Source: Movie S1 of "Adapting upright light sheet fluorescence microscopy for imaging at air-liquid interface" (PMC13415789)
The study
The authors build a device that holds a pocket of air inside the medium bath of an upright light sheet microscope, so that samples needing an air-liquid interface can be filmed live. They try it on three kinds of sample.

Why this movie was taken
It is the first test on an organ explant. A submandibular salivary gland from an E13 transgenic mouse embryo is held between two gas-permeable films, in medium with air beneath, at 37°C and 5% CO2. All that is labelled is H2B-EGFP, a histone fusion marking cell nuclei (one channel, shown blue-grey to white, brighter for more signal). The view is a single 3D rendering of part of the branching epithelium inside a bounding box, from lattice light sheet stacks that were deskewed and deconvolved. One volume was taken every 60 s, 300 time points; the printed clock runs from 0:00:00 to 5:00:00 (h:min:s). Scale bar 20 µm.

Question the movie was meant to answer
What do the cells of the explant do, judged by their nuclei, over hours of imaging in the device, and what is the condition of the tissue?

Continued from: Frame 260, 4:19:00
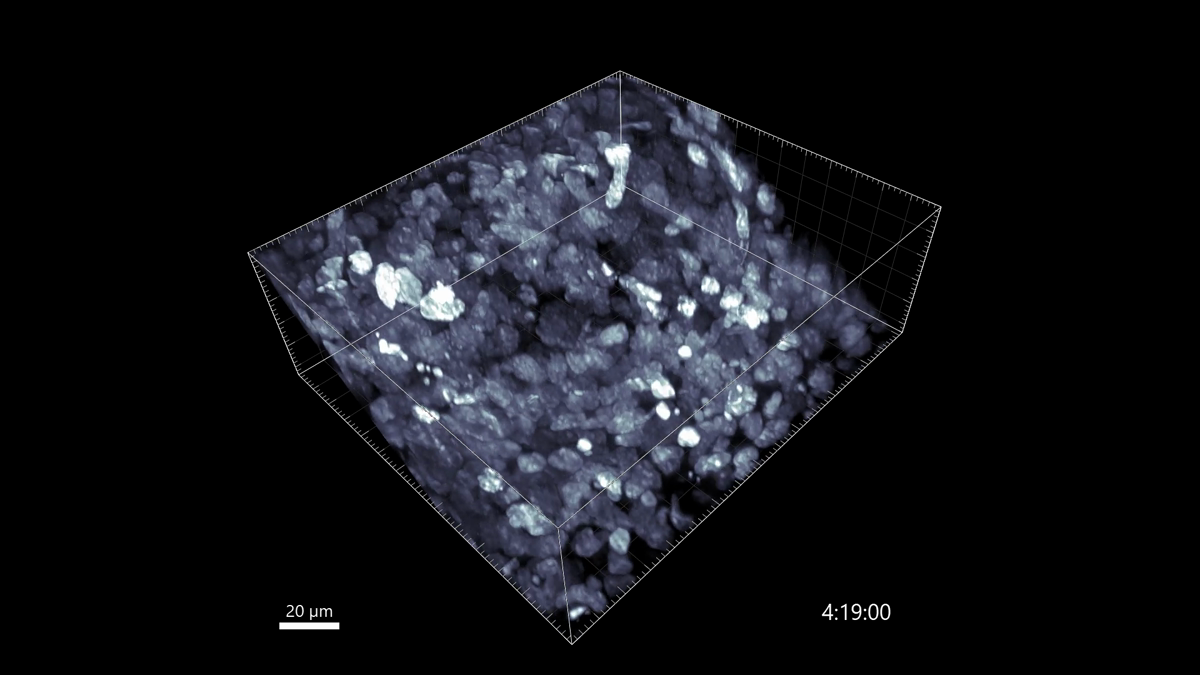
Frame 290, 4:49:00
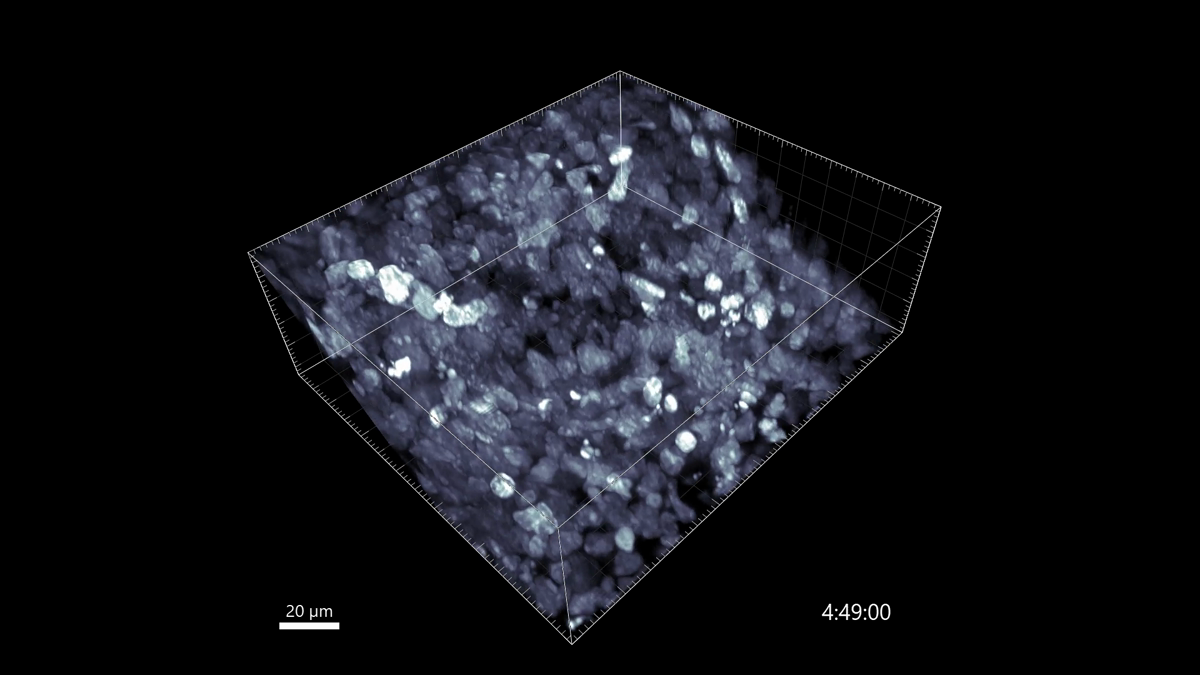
A cell at the tissue edge beyond the gap enters mitosis while other cells probably continue to fragment. Its chromatin turns coarsely granular by 4:37–4:39 and by 4:42 is a compact cluster of thick, joined arms. These look like condensed chromosomes, as in the divisions of the first hour, and unlike the separate smooth beads of dying cells. By 4:49 the cluster has turned and no daughters are seen.

Next to the long-lived pyknotic body, the cell that slid past it stays lodged beside the smooth compact body. Its nucleus rounds up by 4:34 into a textured sphere, then becomes oval, so it looks alive. A phagocyte handling debris would fit, but no engulfment is visible.

Toward the far side, bright elongated chromatin near the compact bodies gives way after 4:39 to a persistent group of small round beads. This supports apoptotic break-up, although several cells overlap there. The smaller condensed body in the curved band stays whole until 4:44 and is reduced to unequal pieces by 4:49; late fragmentation or clipping could explain it.

Near the opposite margin, the two adjoining ovals separate further while keeping unequal brightness, favouring cells sliding past each other. A nucleus in the near part of the tissue is round and clumped from about 4:25, but does not progress, so prophase is doubtful. Most nuclei remain intact.

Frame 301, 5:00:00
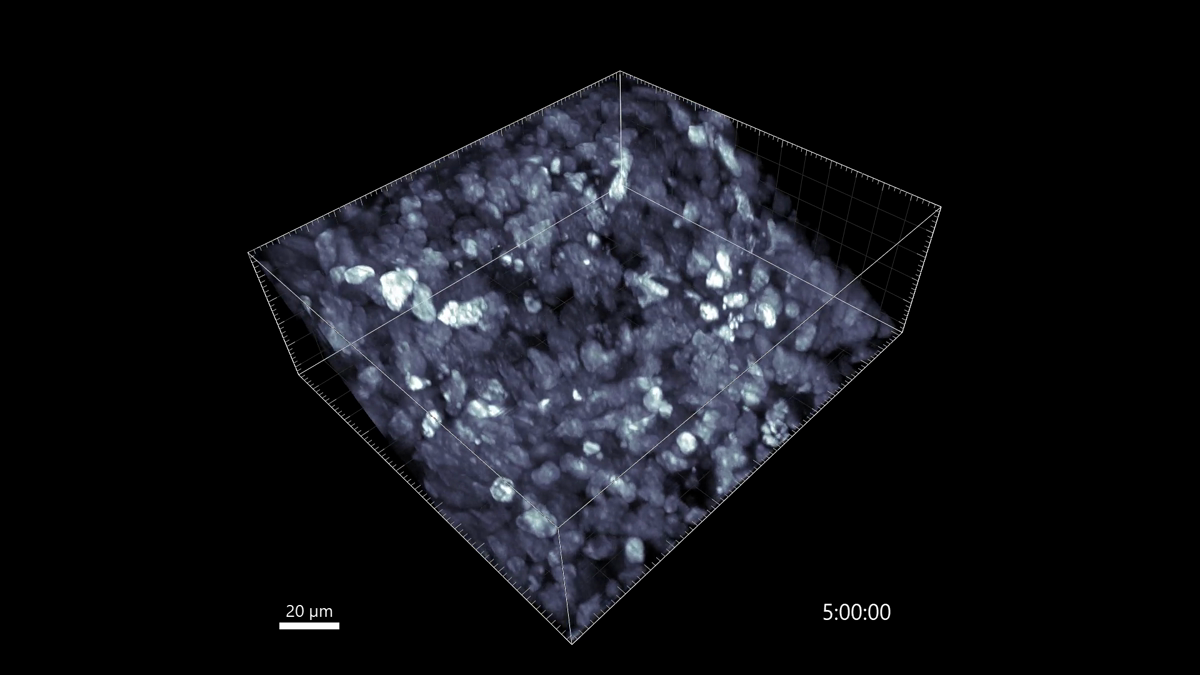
A fast-moving cell, probably a leukocyte, seems to cross the explant and reach the far-side apoptotic debris. A bright nucleus appears in the packed interior at 4:52, is indented at 4:53, rounds into a sphere at 4:54, and is drawn out beside the rod-shaped nucleus at 4:56, more than 20 µm farther on within a minute. Bright chromatin then joins the debris at 4:58, and an elongated nucleus stands above it at 5:00, while neighbours barely move. If these are one cell, it slows or stretches between such bursts and passes the debris; this strengthens the case for amoeboid migration, but identity and uptake are unproven.

At the tissue edge, the mitotic cell turns so that its chromosomes form a ring by 4:53 and a wreath of radiating arms about 9 µm across that lasts to 5:00. This matches the prometaphase figures of the first hour in size and form. Nearly 20 minutes after condensing it has not entered anaphase, which is not yet longer than the earlier division took.

Next to the long-lived pyknotic body, the smaller compact body shrinks and dims against the living nucleus. Engulfment or overlap could explain this.

After five hours most nuclei look intact. The tissue holds rapidly moving cells, scattered death and a cell still in mitosis.

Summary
The E13 gland is branching epithelium in mesenchyme. In other work, its buds grow by division, mostly in their outer layers, and split by clefting (PMC5954160). H2B-EGFP shows only chromatin here, so bud borders and lineage are unseen. At 0:00 nuclei pack the interior, flattened nuclei curve around it, and one cell is already in prometaphase. That cell forms a plate by 0:04 and separates two chromosome sets at 0:15. A second, interior cell goes from prophase (0:26) through prometaphase (0:31) to anaphase (0:52–0:57) and two daughter nuclei (1:04). A third rosette (0:13–0:24) probably divides end-on, a fourth cell condenses at 1:13 without a resolved outcome, and a fifth is in prometaphase at the tissue edge from 4:42 to 5:00. No clear mitotic figure stood out in between.

Death appeared scattered. A round, probably pyknotic body beside the gap lasted for hours without fragmenting. Beaded chromatin at the opposite margin appeared by 2:44 and loosened by 3:14. More compact bodies and beads stood out from 4:19 to 5:00. Drift and abrupt shifts (1:28, 2:32, 2:34) changed which cells were in view, so part of these late changes may reflect sampling.

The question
The movie answers it largely for cell activity. Cells divide in the device: two divisions are seen through to separated daughters, and the clearest took about 20 minutes from condensed chromosomes to anaphase. Nuclei also reshape, and a few cells migrate fast (1:48–1:52, 3:31–3:48, 4:03–4:19, 4:52–5:00). Most nuclei still look intact at 5:00 and one cell is then in mitosis, so the tissue is alive and cycling. However, condensed and beaded nuclei are more conspicuous at 5:00 than at 0:00, so health may be declining locally. The movie cannot separate rising death from debris drifting into view, nor device stress, phototoxicity or dissection damage from normal developmental death. It shows neither clefting nor bud growth, and there is no control explant.

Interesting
1. A bright, irregular nucleus can be followed from 3:31 to about 3:48, mostly at 10–20 µm/min in projection. It touches a condensed body at 3:38–3:39 and moves on, whereas another slides past the pyknotic body at 4:05–4:10 and stays beside a compact body. Macrophages are present in this gland by E13.5 (PMC8766464), but neutrophils are faster than most immune cells (PMC9038224), so identity is open. Confidence is moderate for fast migration, low for identity. Macrophage and neutrophil reporters, crossed to an H2B of another colour and imaged every 10 s, would test this.

2. Condensed nuclei seem to have different fates: one stays round for hours, while another becomes beads that loosen within about 30 minutes (2:44–3:14), some of which are still grouped after 4:00. This could reflect different death programmes or slow clearance at the margin. Confidence is moderate for the difference, low for its cause. A caspase-3 reporter, a membrane-integrity dye and a phagocyte marker would help.

3. Mitoses cluster in the first hour and a half, while compact bright bodies and fast-moving cells are commoner late. This could mean accumulating stress, or a different tissue depth with few cells sampled. Confidence is low. Drift-corrected counts, with unilluminated and standard filter-cultured explants stained for cleaved caspase-3 and phospho-histone H3, would separate these.

